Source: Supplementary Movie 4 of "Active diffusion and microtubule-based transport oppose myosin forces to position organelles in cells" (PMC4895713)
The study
The authors film peroxisomes and other organelles in elongate hyphal cells of the fungus Ustilago maydis, and use drugs, mutants and mathematical modelling to study how organelles move and are distributed.

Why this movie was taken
It compares short-range peroxisome motion under four treatments. Peroxisomes carry the marker GFP-SKL in an otherwise normal strain; contrast appears inverted, so fluorescent signal is dark on a light background. Four labelled panels, left to right: DMSO (solvent control); benomyl (disrupts microtubules); benomyl plus latrunculin A (disrupts microtubules and F-actin); CCCP (impairs respiration and lowers ATP). Methods give 30 min incubation with 30 µM benomyl, 20 µM latrunculin A or 100 µM CCCP. Each panel shows a different region; the direction of the cell tip is not marked. Images were taken about every 150 ms, 100 frames; the printed clock runs from 00.000 to 14.869, evidently seconds. The scale bar is labelled 1, presumably 1 µm.

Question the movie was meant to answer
How, if at all, does the short-range motion of peroxisomes differ between the four treatments?

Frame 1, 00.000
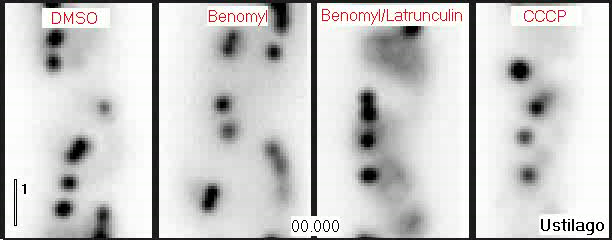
Peroxisomes in these hyphal cells import GFP-SKL through its C-terminal SKL targeting signal, so each compact spot reports a peroxisome's matrix. From other work in *U. maydis*, a few peroxisomes at a time travel long distances along microtubules by hitchhiking on early endosomes driven by kinesin-3 and dynein, while most only jitter locally. That jitter could come from thermal collisions, or from ATP-consuming motors that stir the crowded cytoplasm and so move even organelles they do not carry. Actin and myosin could also push peroxisomes or tether them.

The treatments separate these possibilities: benomyl removes microtubule tracks, latrunculin A also removes F-actin, and CCCP starves ATP-dependent processes in general. Motion that survives CCCP would be thermal or powered by residual ATP.

After the 30 min incubations, discrete peroxisomes persist in all four cells, several lying in loose lengthwise rows, so none of the drugs has abolished the organelles or their GFP content. The oblong body in the DMSO cell is probably two touching peroxisomes or one elongated one. Fainter spots and haze, clearest with benomyl/latrunculin, are probably organelles out of focus or GFP-SKL not yet imported. A single frame reveals position, not mobility, so no treatment effect can be judged yet.

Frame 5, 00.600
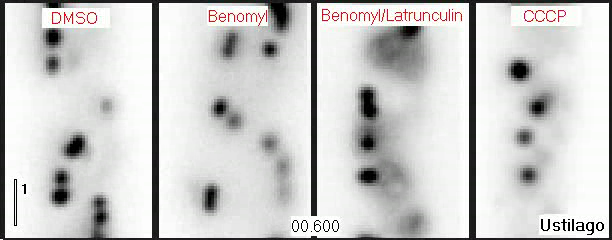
Peroxisomes jitter without microtubule tracks, but barely move when ATP is low. In the DMSO cell, the lower peroxisomes shift 0.2-0.3 µm in 0.6 s and two close up on each other, while the upper pair hardly moves. That rules out drift of the whole cell and suggests locally shared pushing or cytoplasmic flow, though this is not long-range transport.

In benomyl, one peroxisome moves about 0.25 µm toward its neighbour, an elongated one turns, and a smear resolves into roughly three foci, probably separate peroxisomes. Much of this motion therefore seems independent of intact microtubules. With latrunculin added, only the upper pair creeps by under 0.1 µm, consistent with actin contributing to the motion.

CCCP peroxisomes stay almost fixed, so purely thermal displacement in this cytoplasm is probably small. CCCP might also stiffen the cytoplasm, since energy depletion and acidification do so in yeast. One cell per treatment over 0.6 s makes this ranking provisional.

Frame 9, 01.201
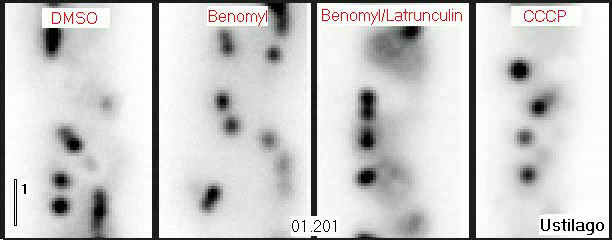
Peroxisomes in the DMSO cell move independently and reverse course, as expected of local stirring rather than steady transport. The pair that had closed up separates again as its lower member moves about 0.2 µm away, while the upper pair converges until its foci merge. This weakens the earlier idea of a shared flow. Nearby, the oblong body swings through roughly 90°, mostly within 0.45 s, exposing a bright end and a dimmer one. It is probably two peroxisomes in contact, though one elongated organelle remains possible. A faint spot emerges beside it, perhaps a small peroxisome moving away or coming into focus.

Benomyl-treated peroxisomes still separate by 0.1-0.15 µm and turn, further evidence that intact microtubules are not essential for this agitation. With latrunculin added, most displacements stay below 0.1 µm, consistent with an actin contribution. CCCP peroxisomes remain almost fixed, so their stillness has now lasted 1.2 s, supporting a need for ATP; stiffened cytoplasm remains an alternative route to the same effect.

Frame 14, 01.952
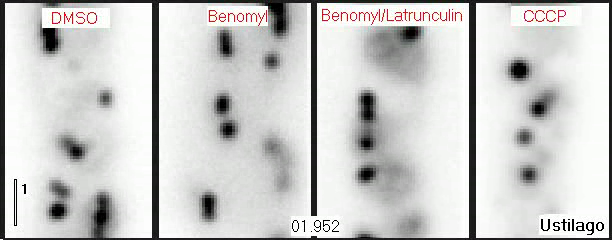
DMSO peroxisomes keep jittering in different directions, as expected of local agitation. The upper member of the lower pair shifts about 0.2 µm, dims and broadens into an oblique, elongated shape, perhaps because an elongated organelle turns or two overlapping peroxisomes come apart. The oblong body's brighter end moves about 0.15 µm the same way, whereas a faint peroxisome across the cell creeps the opposite way and sharpens, probably entering focus. The faint spot beside the oblong body is lost, either merging with it or leaving focus.

In benomyl, the lowest elongated peroxisome rotates gradually until it lies lengthwise. Several others shift about 0.1-0.15 µm in roughly the same direction, so part of this movement may be cytoplasmic flow or cell drift; rotation and unequal steps indicate additional local forces.

With latrunculin added, peroxisomes remain in their row, but the lowest two approach by about 0.1 µm, so motion is reduced rather than abolished. CCCP peroxisomes remain nearly fixed after almost 2 s, consistent with dependence on ATP.

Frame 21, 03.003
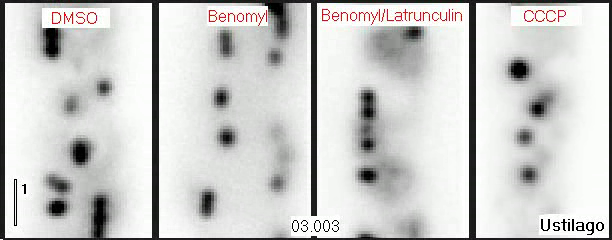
Undirected agitation continues in the DMSO cell, where neighbouring peroxisomes move and turn independently. The single peroxisome beside the oblong body moves about 0.25 µm away from it, mostly within 0.45 s, then nearly stops. The oblong body's dim end brightens to match the other as it swings lengthwise and compacts into a rounded spot, as expected if two touching peroxisomes level in focus and then overlap, or one elongated organelle tips end-on. The elongated organelle below turns crosswise and partly back. A faint peroxisome appears at about 2.85 s, probably entering focus, and shifts about 0.2 µm in the next 0.15 s.

In benomyl, the central pair moves apart by about 0.3 µm in opposite directions. Uniform drift cannot explain this, so local forces that do not need intact microtubules remain likely. With latrunculin added, the row loosens by less than 0.1 µm and a faint focus emerges within it. CCCP peroxisomes are still essentially fixed after 3 s.

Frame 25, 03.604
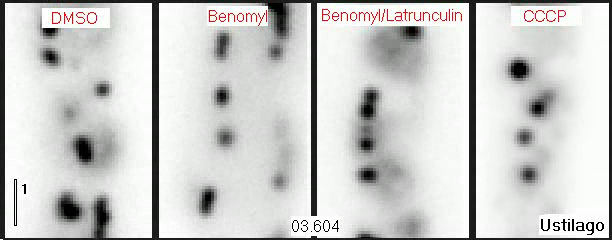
Peroxisomes in the DMSO cell are pushed together and apart by forces acting over less than a micrometre. The elongated organelle turns lengthwise and meets the peroxisome below within about 0.3 s. In the next 0.3 s it advances about 0.3 µm lengthwise while the round one is displaced about 0.25 µm sideways, so the two seem to slide past each other, although a brief attachment is not excluded. Meanwhile the upper pair, merged earlier, splits, its lower member moving about 0.15 µm away, so close contact there was transient. The oblong body briefly lengthens to show two foci, then shortens again, slightly favouring two touching peroxisomes. Beside it a diffuse signal appears while the faint peroxisome farther up fades, probably organelles moving through depth, which a single focal plane under-records.

Benomyl-treated peroxisomes tilt and mostly shift no more than about 0.1 µm, less than in the preceding second, so their agitation is uneven over time. With latrunculin added, the row's top member steps sideways by under 0.1 µm while the others hold position. CCCP peroxisomes remain fixed, even as DMSO organelles rearrange.

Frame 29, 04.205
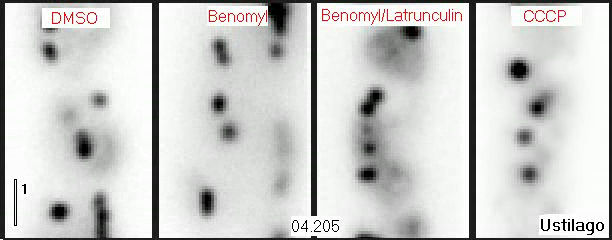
A peroxisome in the DMSO cell makes a fast lengthwise run out of view, the first movement here that looks like directed transport rather than jitter. The elongated organelle slides past the round one, is drawn into a streak as it moves during the exposure, and is almost gone by about 4.05 s. It travels at least 0.65 µm in 0.45 s, or 1.5 µm/s or more, and takes about a third of the joined signal with it. In *U. maydis*, early endosomes drag peroxisomes along microtubules for short periods (PMC5176036), so hitchhiking is likely, although neither endosome nor track is labelled. The round peroxisome stays behind, about 0.2 µm farther from its neighbour across the cell, so their contact was transient. The single peroxisome near the oblong body moves about 0.25 µm back toward it, a reversal that fits random stirring.

In benomyl, the central pair, which had separated, converges by about 0.25 µm, with both members moving, and elongated peroxisomes tilt, so the quieter preceding interval was only a lull. With latrunculin added, two row members shift about 0.1 µm while the lowest stays put, so weak agitation persists without either filament system, assuming both were fully disrupted. CCCP peroxisomes remain fixed, so the residual motion probably needs ATP too.

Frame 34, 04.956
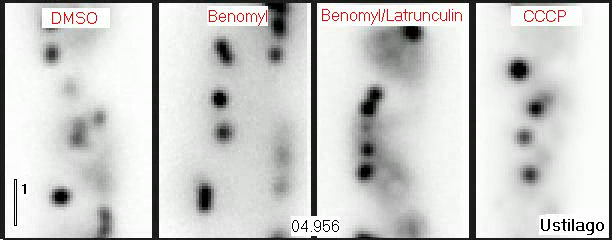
Peroxisomes in the DMSO cell now move in opposing lengthwise groups, so the cytoplasm may be shearing or counterflowing briefly. The round lower peroxisome, the oblong body and the faint peroxisome above it shift about 0.3, 0.3 and 0.6 µm one way. On the other side of the cell, the single peroxisome, a diffuse out-of-focus signal and the lower elongated profile shift about 0.3-0.5 µm the opposite way, mostly in the last 0.45 s. This partly revives the shared-flow idea, though only locally. The faint peroxisome, briefly sharp, makes three successive steps in one direction at about 1.4 µm/s, so a short motor-driven run is possible. It then fades, as does the oblong body, probably leaving focus.

Benomyl-treated peroxisomes tilt and shift about 0.1 µm, without comparable opposing movement, and with latrunculin added the lowest shifts under 0.1 µm. CCCP peroxisomes remain fixed, so the contrast with DMSO is the clearest yet.

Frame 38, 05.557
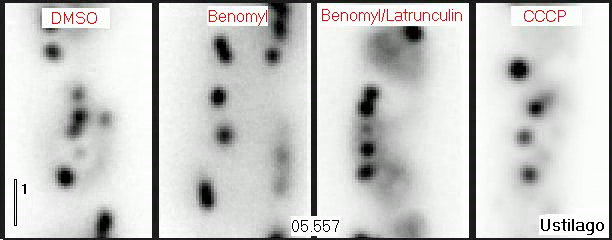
Opposing movements persist in the DMSO cell, but its peroxisomes no longer behave as one stream. The round lower peroxisome advances about 0.45 µm toward the oblong body in near-even steps, roughly 0.75 µm/s. That persistence is unlike simple jitter and suggests local flow or a brief motor-driven pull. The oblong body shifts about 0.2 µm the same way, but the faint peroxisome beyond it jumps about 0.2 µm toward it, so the members of that earlier group now diverge in direction. As the oblong body refocuses, it resolves into two foci, further favouring two touching peroxisomes. The lower elongated profile darkens and compacts within 0.3 s, either entering focus or being joined by the diffuse organelle that was nearby.

Benomyl-treated peroxisomes tilt, and the central pair separates by just over 0.1 µm. With latrunculin added, the row's top member shifts about 0.1 µm sideways while the others barely move. CCCP peroxisomes remain fixed.

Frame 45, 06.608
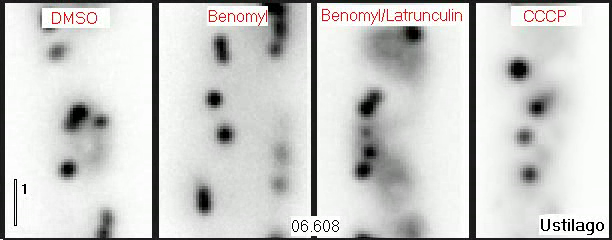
The directed advance in the DMSO cell stalls and partly reverses, so whatever pushed or pulled that peroxisome acted only briefly. The round lower peroxisome moves another 0.3 µm toward the oblong body, mostly in the first 0.3 s, then slips back about 0.1 µm. This could be a motor detaching or local flow subsiding. The faint peroxisome beyond the oblong body vanishes within 0.3 s as the body darkens, so it may have joined or overlapped it, although a focus change is also possible. The body rocks between oblique and lengthwise, while the single peroxisome beside it sharpens and closes in by about 0.2 µm.

In benomyl, the lowest peroxisome tilts, the small one below the upper cluster moves about 0.15 µm toward it, and the smear opposite resolves into two foci. With latrunculin added, the row's lowest two converge by about 0.1 µm, so weak agitation continues. CCCP peroxisomes remain fixed after 6.6 s.

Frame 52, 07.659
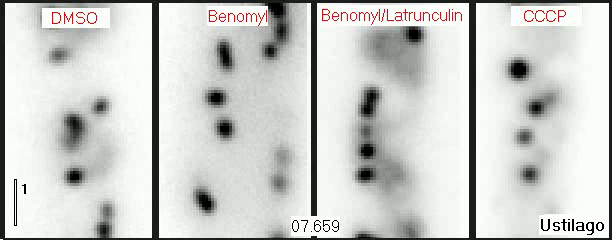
Opposing lengthwise motion returns in the DMSO cell with its sense reversed. The round lower peroxisome and oblong body now move about 0.2 µm back the way they came, while across the cell the single peroxisome and the upper focus of the lower elongated profile move the opposite way by about 0.3 and 0.15 µm. The single peroxisome lingers, then covers most of its path in the last 0.45 s, at roughly 0.7 µm/s. This reversal suits fluctuating local shear or counterflow better than one fixed transport direction, although separate brief motor pulls remain possible. The oblong body turns lengthwise and partly dims, probably tilting out of focus.

In benomyl, the lowest peroxisome tilts and the central pair closes by about 0.1 µm. With latrunculin added, the row's lowest two separate by about 0.1 µm, undoing their recent approach, while its top pair turns lengthwise, so weak agitation persists. CCCP peroxisomes remain fixed, without even these small rearrangements.

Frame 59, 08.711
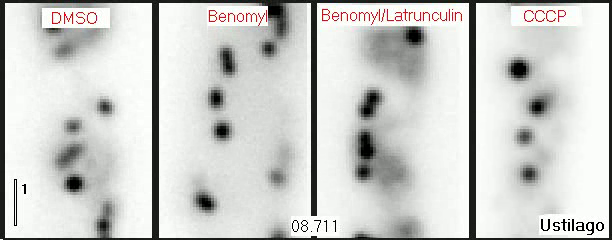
Touching or overlapping peroxisomes in the DMSO cell come apart, so their contact was probably transient rather than adhesive. Within 0.15 s the oblong body resolves into a small round peroxisome and an elongated remainder. This favours the earlier idea that the faint peroxisome overlapped the body when it vanished, although fission cannot be excluded. The remainder then turns oblique and moves about 0.25 µm; the small one follows by about 0.15 µm, so the gap between them widens by only about 0.1 µm. The single peroxisome first continues about 0.2 µm, then reverses; from about 8.1 s it, both separated organelles and the round lower peroxisome shift the same way by about 0.15-0.3 µm. The lower elongated profile does not follow, so local flow is likelier than cell drift.

In benomyl, the central pair's upper member turns lengthwise and others shift about 0.1-0.15 µm. With latrunculin added, a faint row member darkens and closes on its neighbour by about 0.1 µm, partly by entering focus. CCCP's discrete peroxisomes remain nearly fixed; only the haze beside one shrinks, perhaps an out-of-focus organelle moving slightly.

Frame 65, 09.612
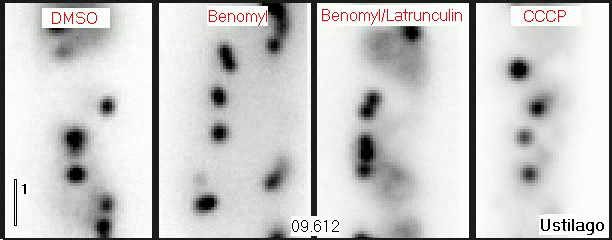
Peroxisomes in the DMSO cell that had just parted come back together, so local forces repeatedly make and break contacts. Within roughly 0.45 s the small round peroxisome moves about 0.2 µm toward the elongated one, whose near end comes about 0.15 µm to meet it. That organelle then swings from oblique to nearly lengthwise, and in the last 0.3 s the joined profile compacts and darkens, as expected from overlap plus refocusing; nothing here demonstrates fusion. The round lower peroxisome shifts about 0.2 µm toward them, opposite to the small one, while the single peroxisome across the cell barely moves. The shared shift of the previous interval has therefore broken up, as fluctuating rather than sustained flow would predict.

In benomyl, the lowest peroxisome swings to the opposite tilt and a faint focus becomes distinct beside it, probably another organelle near the edge of focus. The central pair separates by about 0.1 µm, and the faint smear opposite sharpens into an oblique profile, probably entering focus. With latrunculin added, row members shift under 0.1 µm. CCCP peroxisomes remain fixed.

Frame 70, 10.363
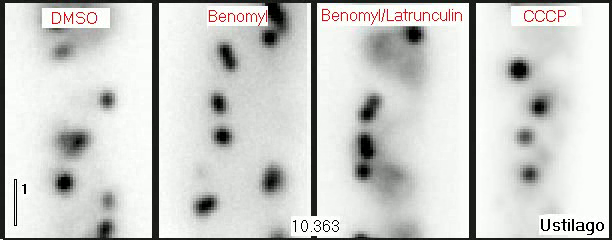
Peroxisomes that had overlapped in the DMSO cell come apart again, so their contact did not mean fusion. Within about 0.3 s the compact profile opens into a fainter focus beside a darker, oblique elongated one. This fits the earlier pair separating sideways, although their individual identities are uncertain. The foci then blur together and dim, probably partly by leaving focus. The round lower peroxisome creeps sideways, then retreats obliquely from them, about 0.3 µm overall and mostly in the last 0.3 s, undoing its previous approach. The single peroxisome across the cell shifts about 0.15 µm the opposite way lengthwise, so uniform drift cannot explain both.

In benomyl, the central pair shifts 0.1-0.15 µm one way lengthwise, while the small peroxisome below the upper cluster moves almost 0.2 µm the other way. The oblique profile opposite shortens and darkens, probably tilting as it refocuses. With latrunculin added, most shifts stay below 0.1 µm. CCCP peroxisomes remain essentially fixed.

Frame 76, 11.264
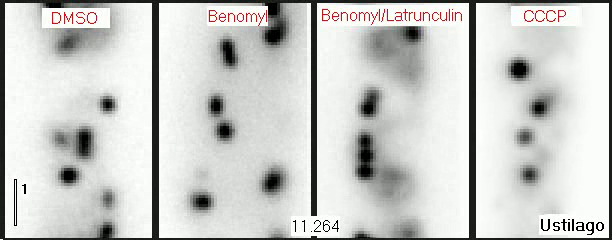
Peroxisomes in the DMSO cell part fully instead of staying joined, so their previous overlap was transient contact. From about 10.5 s the fainter one moves sideways until it lies roughly 0.5 µm from the elongated one, which swings lengthwise and then darkens sharply near 11.1 s, probably as it levels into focus. The round lower peroxisome moves about 0.15-0.2 µm obliquely toward the elongated one, again undoing its last step. The single peroxisome across the cell shifts only about 0.1 µm the opposite way, so agitation is local and uneven.

In benomyl, the central pair closes by about 0.1 µm, the upper elongated peroxisome turns lengthwise and back, and the small one meets the upper cluster. Rocking and approach therefore continue without intact microtubules. With latrunculin added, the row's dense member gradually resolves into two foci, with shifts of about 0.1 µm or less, probably two touching peroxisomes easing apart. CCCP peroxisomes stay fixed; only the haze beside one sharpens slightly.

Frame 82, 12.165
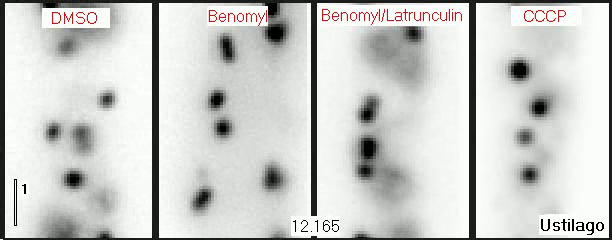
Peroxisomes in the DMSO cell collide and part again within fractions of a second, as expected of agitation whose direction keeps changing. The round lower peroxisome shifts sideways by about 0.2 µm until it meets the elongated one, which advances toward it by about 0.15 µm. At about 12.0 s they separate in opposite directions within 0.15 s. Across the cell, the single peroxisome moves lengthwise by about 0.3 µm, then reverses about 0.2 µm, mostly in that same 0.15 s. The fainter peroxisome blurs, then sharpens as the elongated one dims, probably exchanging focal depth. The lower profile also blurs, so agitation is three-dimensional and in-plane shifts understate it.

In benomyl, the lowest peroxisome swings from crosswise to oblique, and the central pair shifts 0.05-0.1 µm in one direction. With latrunculin added, the two foci that had just resolved merge again while the lowest stays put, so weak, reversible motion persists. CCCP peroxisomes remain fixed after 12 s; only the haze beside one shrinks again.

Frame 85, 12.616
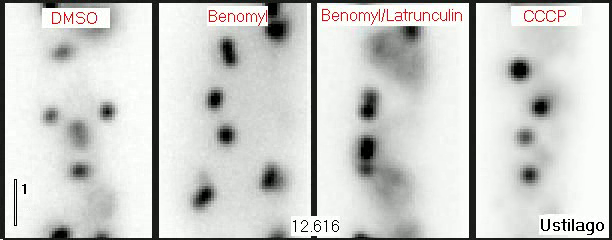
Opposing lengthwise movement returns in the DMSO cell, again as expected of brief local shear or separate active pushes. The fainter peroxisome slips back slightly, then moves about 0.35 µm lengthwise, mostly in one 0.15 s step. The round lower one moves about 0.2 µm obliquely in the same general direction, approaching the elongated organelle again, which shifts only about 0.1 µm. Across the cell, the single peroxisome moves about 0.25 µm the other way. The faint uppermost peroxisome, however, moves about 0.15 µm toward the advancing ones, so even this side of the cell does not move as a uniform stream. Farther down, a diffuse haze condenses into a dark peroxisome by about 12.3 s, probably one moving into focus, which again shows motion through depth.

In benomyl, the central pair separates by almost 0.2 µm, mostly because its lower member moves away, with the largest step in the last 0.15 s, so abrupt steps persist without intact microtubules. With latrunculin added, the row's top pair turns lengthwise with shifts of about 0.1 µm, while the lowest peroxisome shifts less and dims, probably leaving focus. CCCP peroxisomes remain fixed.

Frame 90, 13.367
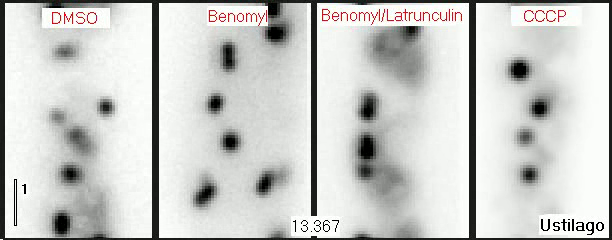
Local pushes in the DMSO cell again switch direction within fractions of a second. The round lower peroxisome first edges toward the elongated one and slides sideways, by about 0.35 µm in all between 12.8 and 13.2 s. It then turns back and retreats lengthwise by about 0.15 µm, undoing much of its approach. The elongated peroxisome swings from lengthwise to oblique in a single 0.15 s step, then shifts about 0.1 µm in the direction of that retreat, while the single peroxisome across the cell steps about 0.1 µm the other way. A peroxisome farther down moves about 0.2 µm toward the retreating one, so the movements converge rather than form a stream.

In benomyl, several peroxisomes shift about 0.1 µm the same way, which may be flow or drift, but the lowest does not follow and the smear opposite separates into a dark oblique profile and a faint focus. With latrunculin added, only the row's top pair shifts noticeably, by about 0.1 µm. CCCP peroxisomes change position by at most about 0.05 µm, still consistent with agitation needing ATP.

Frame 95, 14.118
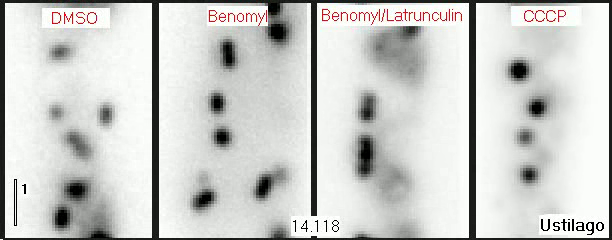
Peroxisomes in the DMSO cell keep stepping in opposing directions and then pausing, as expected of intermittent local pushes. The round lower peroxisome continues its retreat by about 0.35 µm, mostly between 13.5 and 13.8 s, then almost stops. The one farther down moves about 0.1 µm toward it, so the two converge, which a uniform stream would not produce. The single peroxisome edges about 0.1 µm one way, then jumps back about 0.2 µm within 0.15 s. It looks stretched lengthwise afterwards, perhaps because it moved during the exposure. The elongated peroxisome swings nearly lengthwise, then back to oblique.

In benomyl, the central pair's lower member shifts about 0.2 µm while its partner hardly moves. The lowest peroxisome turns more crosswise, and the faint focus that has stayed beside it for seconds stands out from it again, probably a separate organelle near the edge of focus. With latrunculin added, the row's lowest peroxisome brightens and closes in by under 0.1 µm. CCCP peroxisomes again shift by no more than about 0.06 µm, so the difference from DMSO persists.

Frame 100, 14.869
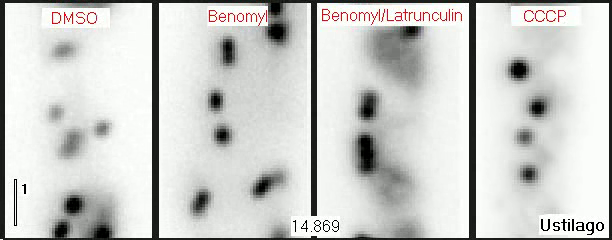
DMSO peroxisomes keep being displaced by brief, local pushes to the last frame. The lowest moves about 0.25 µm away from its neighbours, mostly in the first 0.45 s, and the round one above it follows by 0.3 µm, chiefly in the last 0.3 s. The single peroxisome shifts about 0.3 µm the same way, while the faint one barely moves and the elongated one swings through lengthwise to the opposite tilt, mostly in place. A shared direction with staggered timing fits patchy flow or separate pushes.

In benomyl, the lowest peroxisome turns more lengthwise, but the others shift under 0.1 µm. With latrunculin added, the row's foci ease apart and close again. CCCP peroxisomes remain fixed.

Over nearly 15 s, agitation ranks DMSO, benomyl, benomyl/latrunculin, then CCCP. Microtubules and actin therefore probably both contribute, and nearly all the motion seems to need ATP, though CCCP may also stiffen cytoplasm. One cell per treatment cannot establish the ranking.

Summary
Peroxisomes, marked by imported GFP-SKL, behave here like particles in a cytoplasm stirred by brief local forces, and little of their motion is sustained transport. In the DMSO cell, peroxisomes step, turn, touch and part throughout. Neighbours close up by 0.6 s and separate by 1.2 s. Between 3.6 and 4.1 s one elongated peroxisome slides past a round one and runs out of view at 1.5 µm/s or more, the clearest sign of directed transport. At 4.2-5.6 s peroxisomes on opposite sides of the cell move lengthwise in opposite directions, one briefly at about 1.4 µm/s, and by 7.7 s the sense has reversed. Overlapping organelles come apart by 8.7 s, rejoin by 9.6 s and part fully by 11.3 s. With benomyl, peroxisomes still rock and shift, usually by 0.1-0.2 µm; the central pair separates around 3.0 s and reconverges at 4.2 s. With latrunculin added, the row persists and most shifts are about 0.1 µm or less. With CCCP, discrete peroxisomes hold position from 0 to 14.9 s. Energy-dependent agitation, supported by the cytoskeleton, probably powers most of this motion.

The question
Partly answered. Short-range motion ranks DMSO, then benomyl, then benomyl/latrunculin, then CCCP: median displacement over 0.6 s is about 0.11, 0.08, 0.04 and 0.01 µm. The DMSO value is a minimum, because fast and out-of-focus organelles drop out of tracks. The CCCP contrast is clear: positions at 0, 3.604, 7.659, 11.264 and 14.869 s nearly superimpose, while the DMSO cell is rearranged each time. Benomyl lowers motion without stopping it (2.4-4.2 s), so intact microtubules contribute but are not essential. The smaller shifts with latrunculin added suggest an actin contribution. The movie cannot show that the filaments were fully disrupted, separate low ATP from CCCP's other effects such as acidification or stiffening, or isolate actin, because there is no latrunculin-only panel. One cell per treatment and focus changes leave the middle of the ranking least secure.

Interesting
1. In the DMSO cell, just after one peroxisome runs out of view (3.6-4.1 s), peroxisomes on opposite sides move in opposite lengthwise directions (4.2-5.6 s), later with reversed sense (7.7 s). This could mean local counterflow or separate motor pulls. The motion is clear, the cause uncertain, and the timing may be chance. Co-imaging inert particles, early endosomes and peroxisomes would test whether all move together.

2. The row under benomyl/latrunculin stays aligned for 15 s, although its members approach and separate. Peroxisomes may be held by another structure, such as ER or plasma membrane, or may simply diffuse too slowly to disperse. Confidence in a tether is low. Labelling those membranes, removing candidate tethers and filming for minutes would help.

3. Benomyl-treated elongated peroxisomes often rotate with little net displacement; the lowest does so repeatedly. Off-centre pushes or a tether at one point could cause this. The rotation is fairly certain, though touching pairs could mimic it. A membrane marker with fast volumetric imaging would tell, with and without CCCP, since CCCP's in-focus peroxisomes look round.

